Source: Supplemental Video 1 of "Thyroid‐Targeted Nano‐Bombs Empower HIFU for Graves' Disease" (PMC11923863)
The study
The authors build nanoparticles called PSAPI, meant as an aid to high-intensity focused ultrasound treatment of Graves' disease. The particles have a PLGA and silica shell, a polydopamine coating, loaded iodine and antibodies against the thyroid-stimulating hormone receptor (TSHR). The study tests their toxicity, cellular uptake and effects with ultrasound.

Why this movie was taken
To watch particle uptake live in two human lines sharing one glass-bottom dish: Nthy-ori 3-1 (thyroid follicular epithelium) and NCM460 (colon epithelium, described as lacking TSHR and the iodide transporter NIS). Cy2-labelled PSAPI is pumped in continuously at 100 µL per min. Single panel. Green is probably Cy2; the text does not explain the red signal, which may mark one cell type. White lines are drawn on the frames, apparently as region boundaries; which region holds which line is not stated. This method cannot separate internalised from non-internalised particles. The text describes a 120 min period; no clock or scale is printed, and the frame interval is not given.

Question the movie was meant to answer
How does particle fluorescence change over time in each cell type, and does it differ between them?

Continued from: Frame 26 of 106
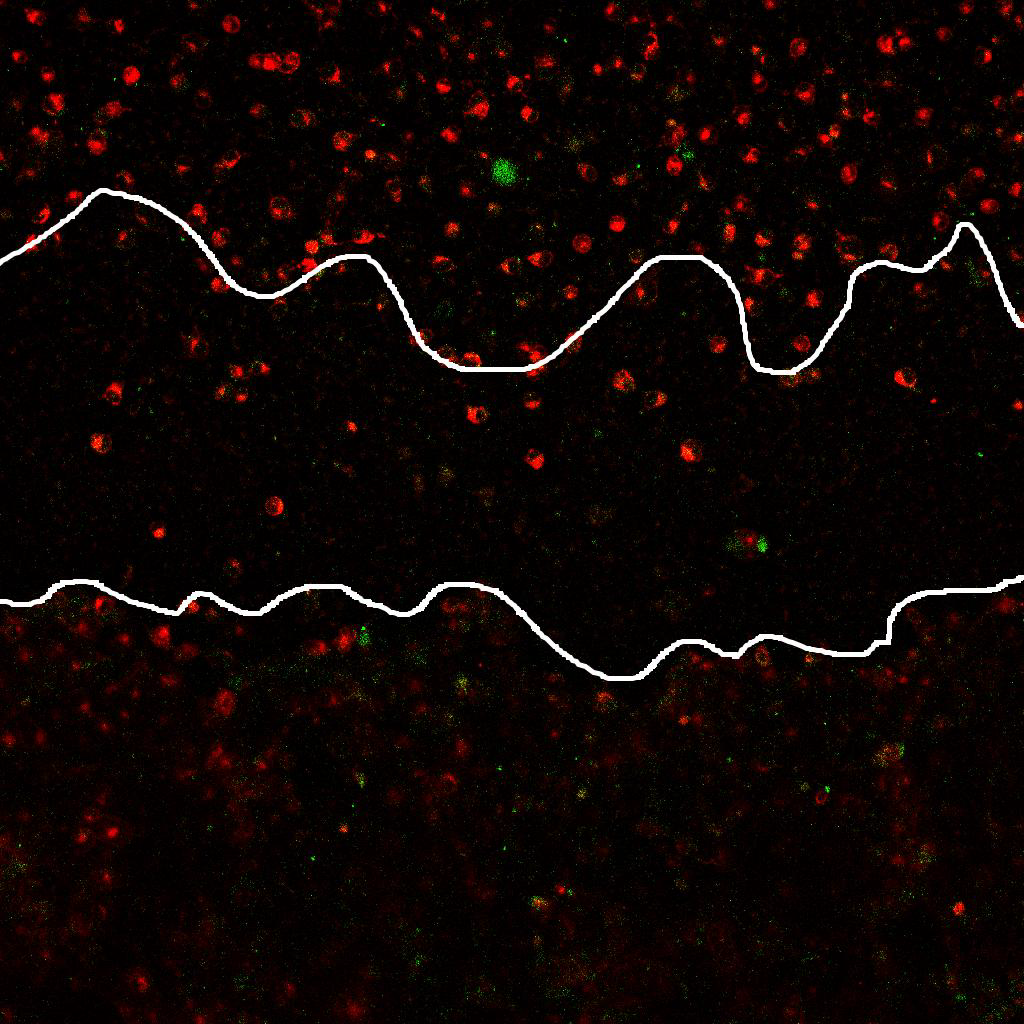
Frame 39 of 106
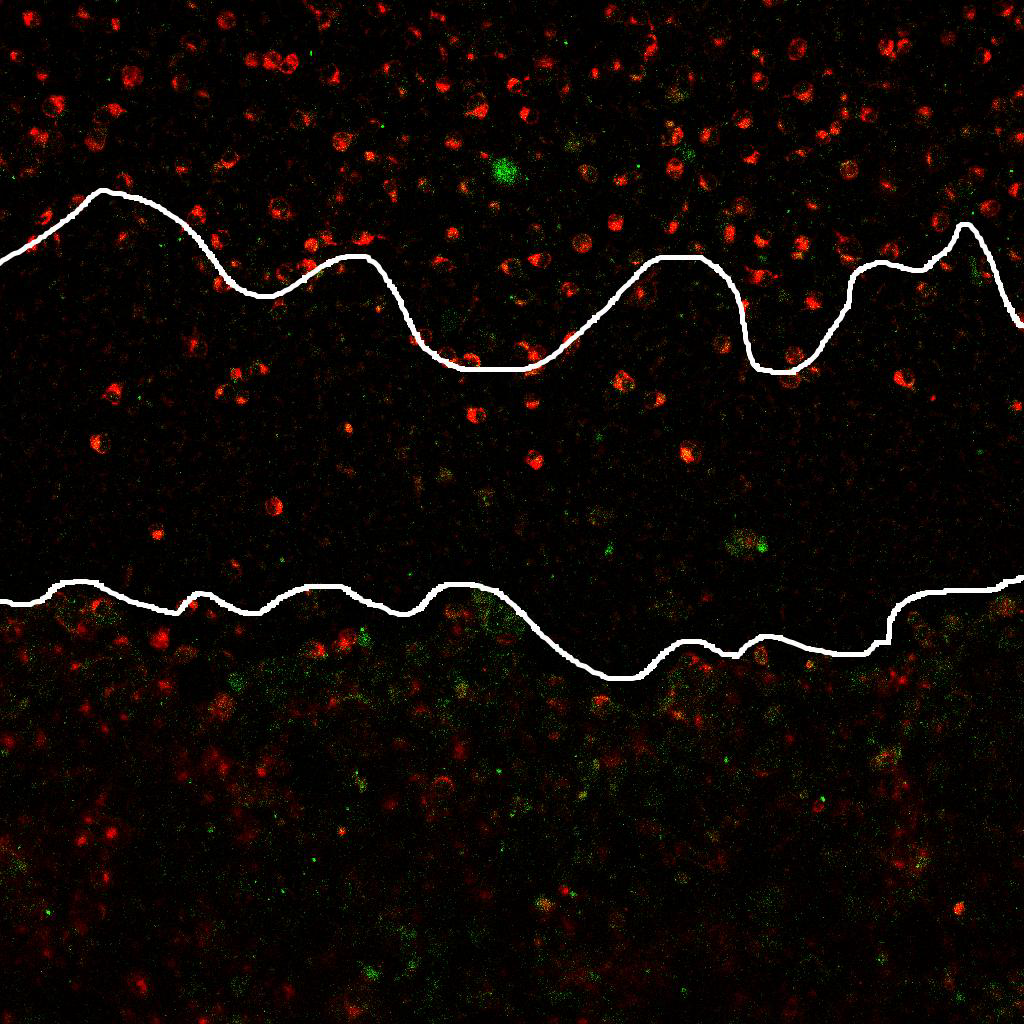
PSAPI association is broadening from scattered cells into a field-wide gain in the dim population, the first hint that the two populations differ. Diffuse Cy2 builds gradually there, first along the margin facing the gap and later deeper in, while most of the gap stays dark. Suspended particles alone would brighten both, so this weakens my earlier emphasis on them and favours particles held by cells. Margin cells probably expose more membrane to the infusion, though the second label also sharpens there, so a focus change may exaggerate the gain.

The brightly labelled cells accumulate too, but as modest mixed signal within individual cells. Several strays strengthen likewise, and one gains Cy2 over the body beside its stable deposit. Docking and endocytosis could both contribute. The dense old patch hardly changes, so it isn't driving the trend. With line identity unknown, the lead can't yet be credited to TSHR. Cells hold position.

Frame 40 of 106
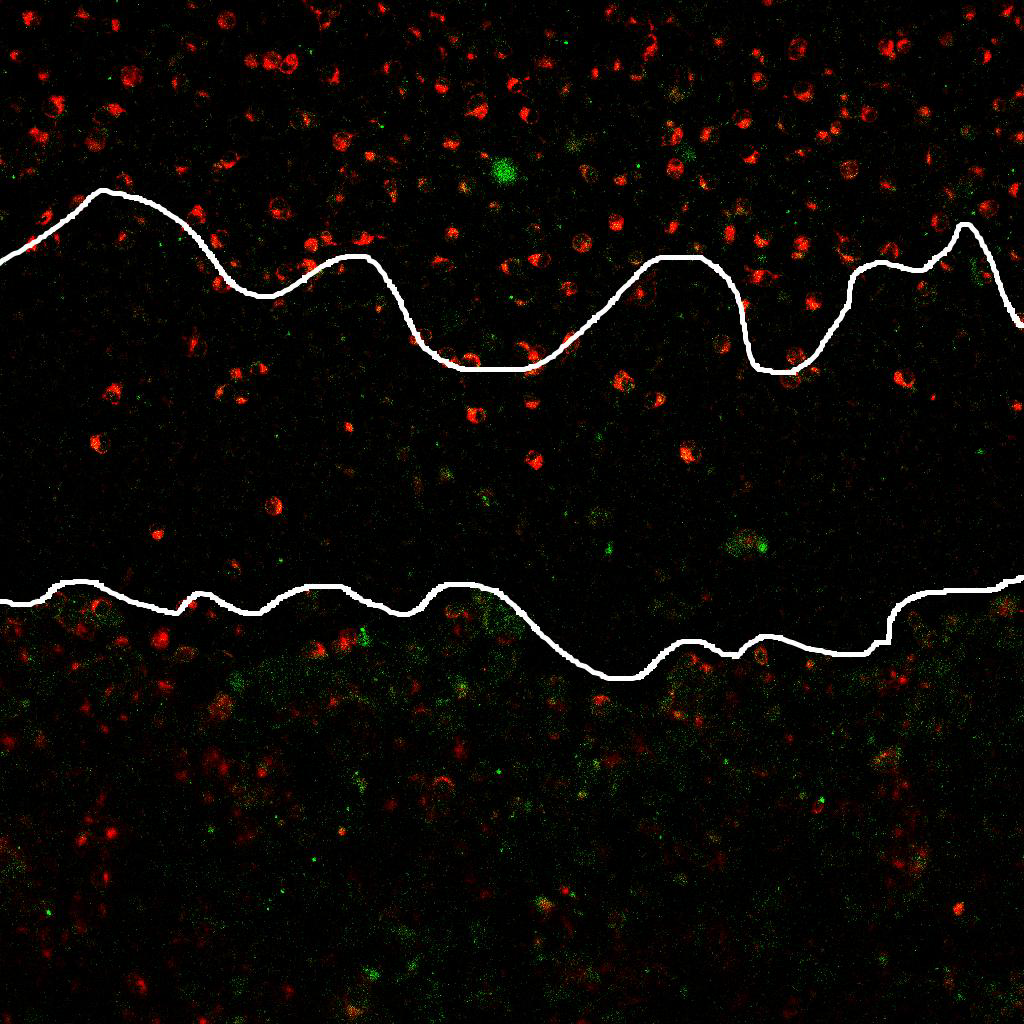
The dim population keeps the PSAPI lead noted last time without a clear further gain. Its average Cy2 rises by only a few per cent over this single step, much like the steps before it, and the bright territory is unchanged. The haze looks more obvious along the margin and deeper in mainly because the diffuse background of the second label drops sharply, by about a third in the dim territory, and no longer covers it.

The compact spots and crescents of that label stay where they were and keep their strength, in the bright cells and strays as well. So cells have not lost label or moved, and a large focus shift is unlikely; the out-of-focus blur has been removed, probably by a change in detection or display. The dense deposit among the bright cells is also unchanged.

In the gap, the cell-like body beside the stable deposit keeps its Cy2, consistent with particle binding or uptake there. Cells keep their positions, so migration doesn't explain the difference. TSHR-guided docking remains possible, but so do non-specific adhesion and denser cell packing, since the dim line is unidentified.

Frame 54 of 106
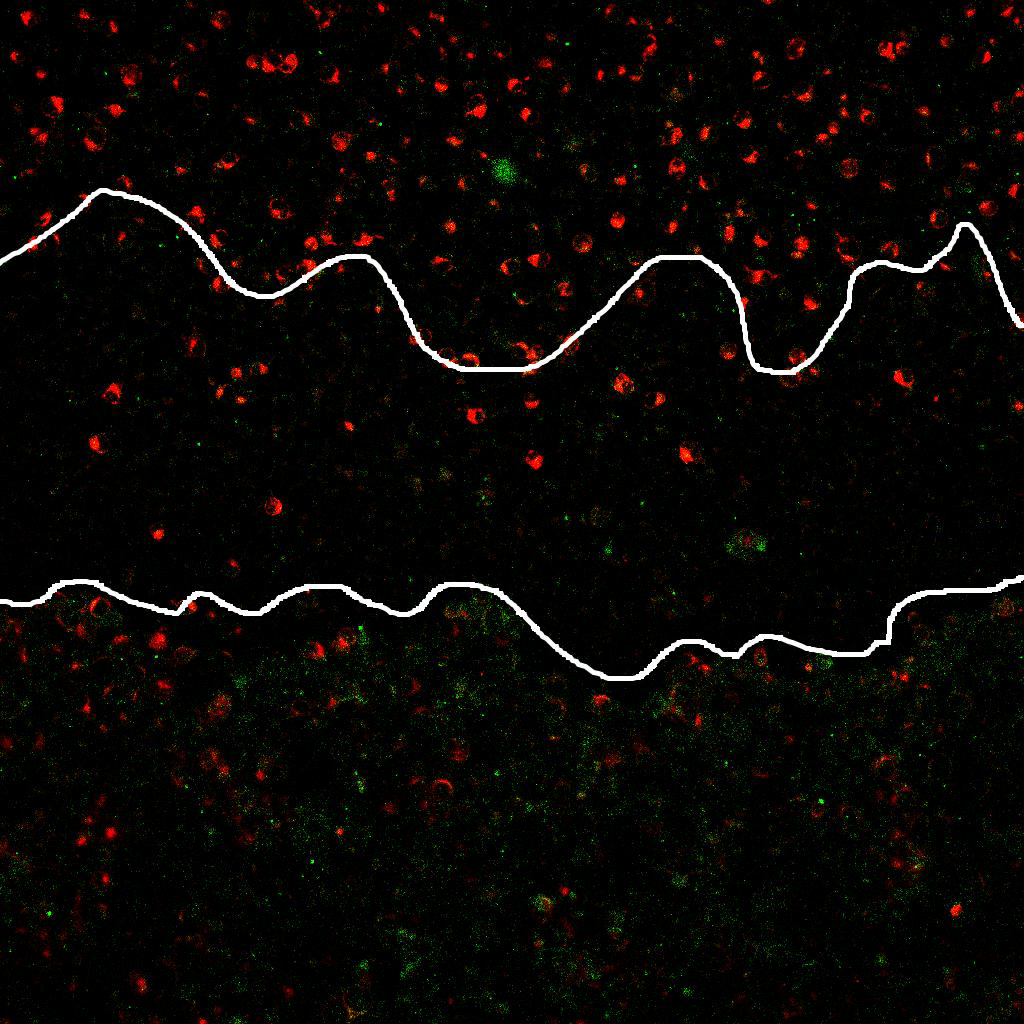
PSAPI signal dips in every territory and then begins to recover, fastest in the dim population. Over about six frames, average Cy2 falls by nearly a quarter in the dim layer, the bright territory and the gap alike, and the dense old deposit fades too. A fall shared in proportion by separate cells and by the gap is more likely a change in focus or detection than particles leaving membranes, so it is weak evidence for detachment.

The signal then climbs again everywhere. By the end the dim population has regained and slightly passed its earlier level, with haze along the margin and more continuous patches deeper in, whereas the bright cells, strays and gap have recovered only part of the loss. Because the dip was shared, this difference in recovery is the informative part: the dim layer is still adding particles about twice as fast in absolute terms. A confluent layer offering a lot of membrane could do this, as could receptor docking.

The gap stays dark and cells hold position, so the contrast follows the cells. Whether TSHR causes it remains open.

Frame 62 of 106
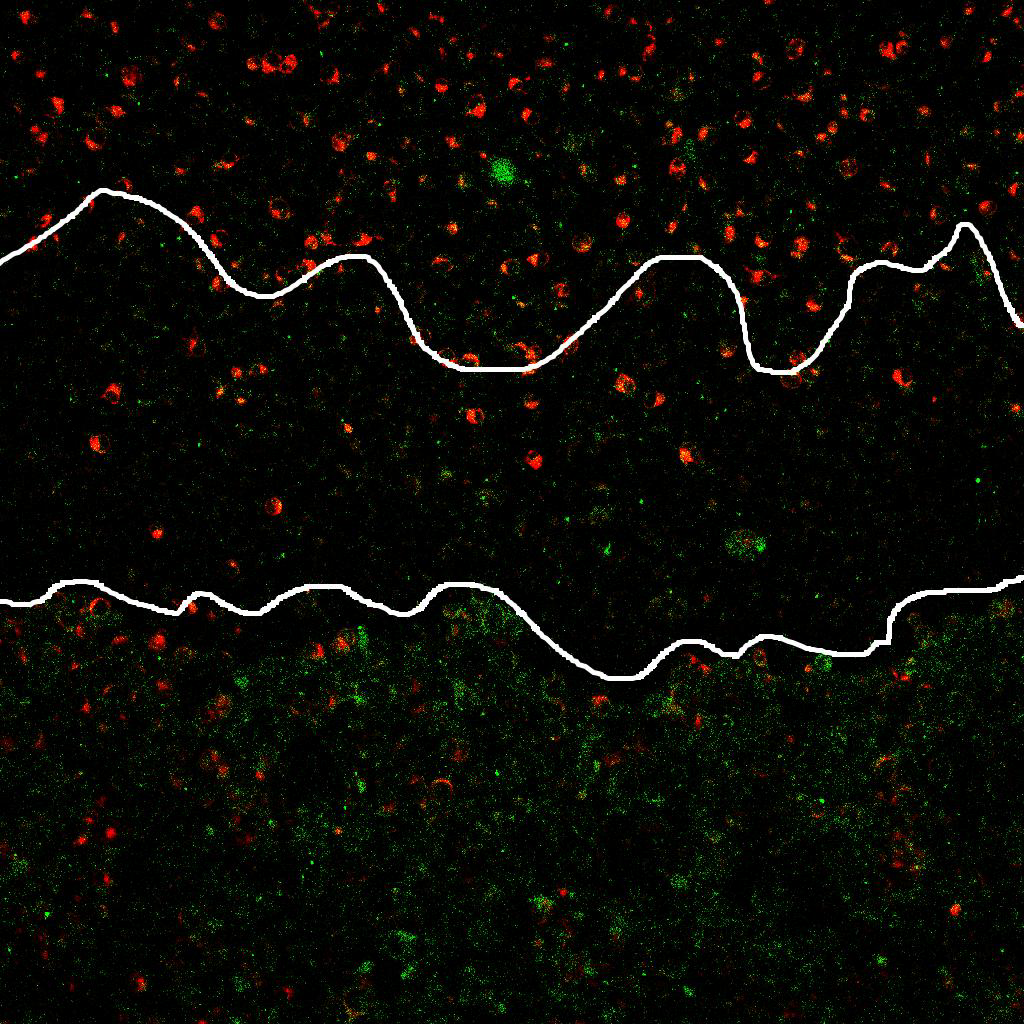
The dim population widens its PSAPI lead, with Cy2 becoming a nearly continuous haze from the margin facing the gap to deep inside. Until the last frame the gain is gradual, about 30%, while the bright territory gains about a fifth and labelled cells stay put. A confluent layer collecting particles over much of its membrane would give this pattern, with docking, non-specific adhesion and endocytosis all possible contributors.

The last frame then jumps, and that jump is probably not uptake. Cy2 rises by about 40% in a single step in the dim layer, the bright territory, the gap and the dense old deposit alike, and specks multiply throughout. Membranes with different particle loads would not all gain in the same proportion at once, so a momentary increase in Cy2 detection is the simplest reading; the second label over the cells hardly changes. A pulse of suspended particles should add a similar amount everywhere rather than scale with what is already there.

The gap remains much darker than the dim layer, so a uniform offset can't explain the difference. Its cause, TSHR or otherwise, still depends on which line this is.

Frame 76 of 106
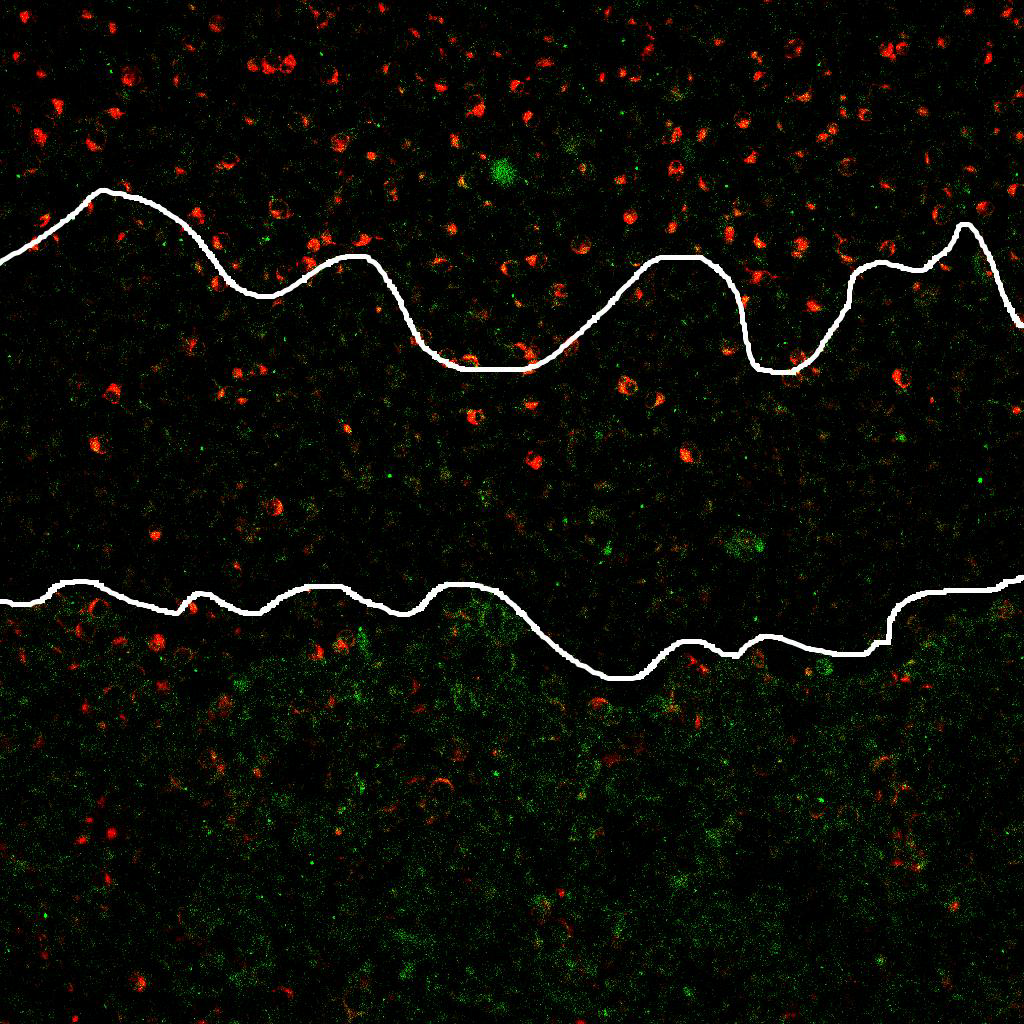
The dim population keeps accumulating PSAPI and keeps its lead. The jump of the last note vanishes in the very next frame, when Cy2 drops by about a quarter in both territories, the gap and the dense deposit together, back to the gradual trend. A one-frame spike that scales everything alike is a detection event, neither uptake nor cells expelling particles.

From there the signal climbs steadily. Measured after the spike, average Cy2 rises by about 40% in the dim layer and in the bright territory, and by over 60% in the gap, where faint patches and specks multiply. The dim layer therefore still gains the most in absolute terms, and its haze becomes smoother and more even, as if particles were spreading over more of the membrane. Comparing only the first and last frames of this interval would hide most of that gain.

The brightly labelled cells and strays gain mixed signal in their crescents, and their dense deposit persists. The rise in the gap means that weakly labelled cells, or particles on the substrate, also contribute. Cells barely move. The contrast is durable, but neither internalisation nor a TSHR cause is shown.

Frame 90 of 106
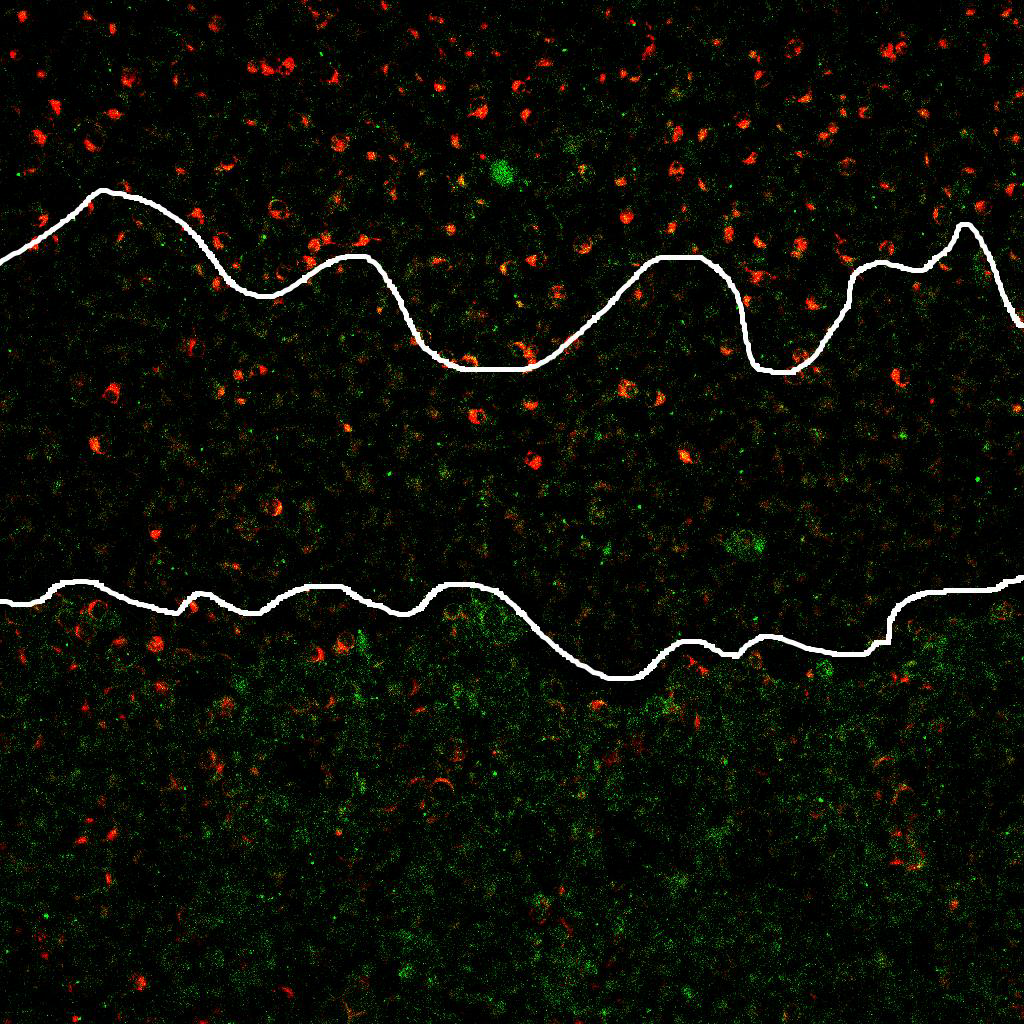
The dim population continues to accumulate PSAPI steadily, keeping its lead. Its Cy2 haze strengthens by about a quarter across the interval, near the margin and deeper in, while labelled cells stay put. Without any sudden jump, this fits continued capture of infused particles on membrane, although slow focus or detection drift could contribute. The bright territory gains by the same proportion from a lower level.

The gap gains proportionally most, by more than a third, and now nearly matches the brightly labelled territory. Faint, roughly cell-sized mottled patches carrying both Cy2 and the second label become widespread there and keep their positions. Settled or swirling particles would not pair so consistently with that label, so these are probably weakly labelled cells, though material stuck to the substrate is not excluded. My earlier use of the gap as a nearly cell-free background therefore looks unsafe; its darkness may partly reflect cells that hold few particles.

Brightly labelled cells and strays gain modest mixed signal, and the dense deposit among them is essentially unchanged. The persistent difference could reflect TSHR, adhesion or cell density, and surface-bound particles still cannot be told from internalised ones.

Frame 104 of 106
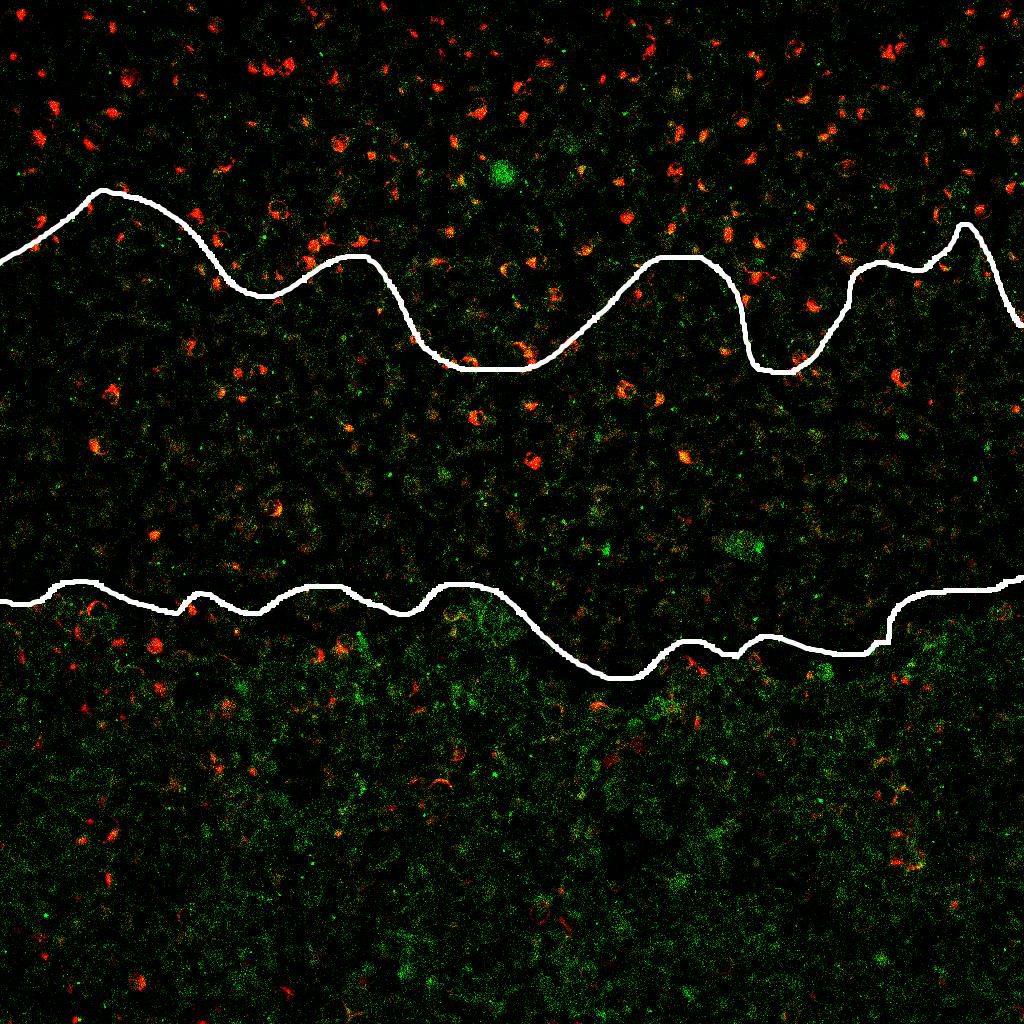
The dim population goes on gathering PSAPI and keeps its lead, but the rise slows at the end. Its Cy2 haze thickens by about a fifth in small steps, most clearly just behind the margin, where patches become denser and start to trace rounded, cell-sized outlines around darker centres. Particles coating cell edges, or held in cytoplasm around nuclei, would both look like this. A larger dark area within the layer stays at about a third of its surroundings, which argues against suspended particles as the main source, since these should brighten it too. It may be a gap in the layer or cells that bind little.

The gap and the brightly labelled cells also gain, and the gap now averages slightly more Cy2 than the bright territory. Several strays shift toward mixed signal because their Cy2 rises while their second label holds steady. Capture there suggests a difference of degree, not all-or-none targeting. The old dense deposit is unchanged, and cells hold position.

Over the last few frames the gain falters in all three areas together. Filled binding sites, less particle supply or slight detection drift could each do this, so neither saturation nor TSHR's role is settled.

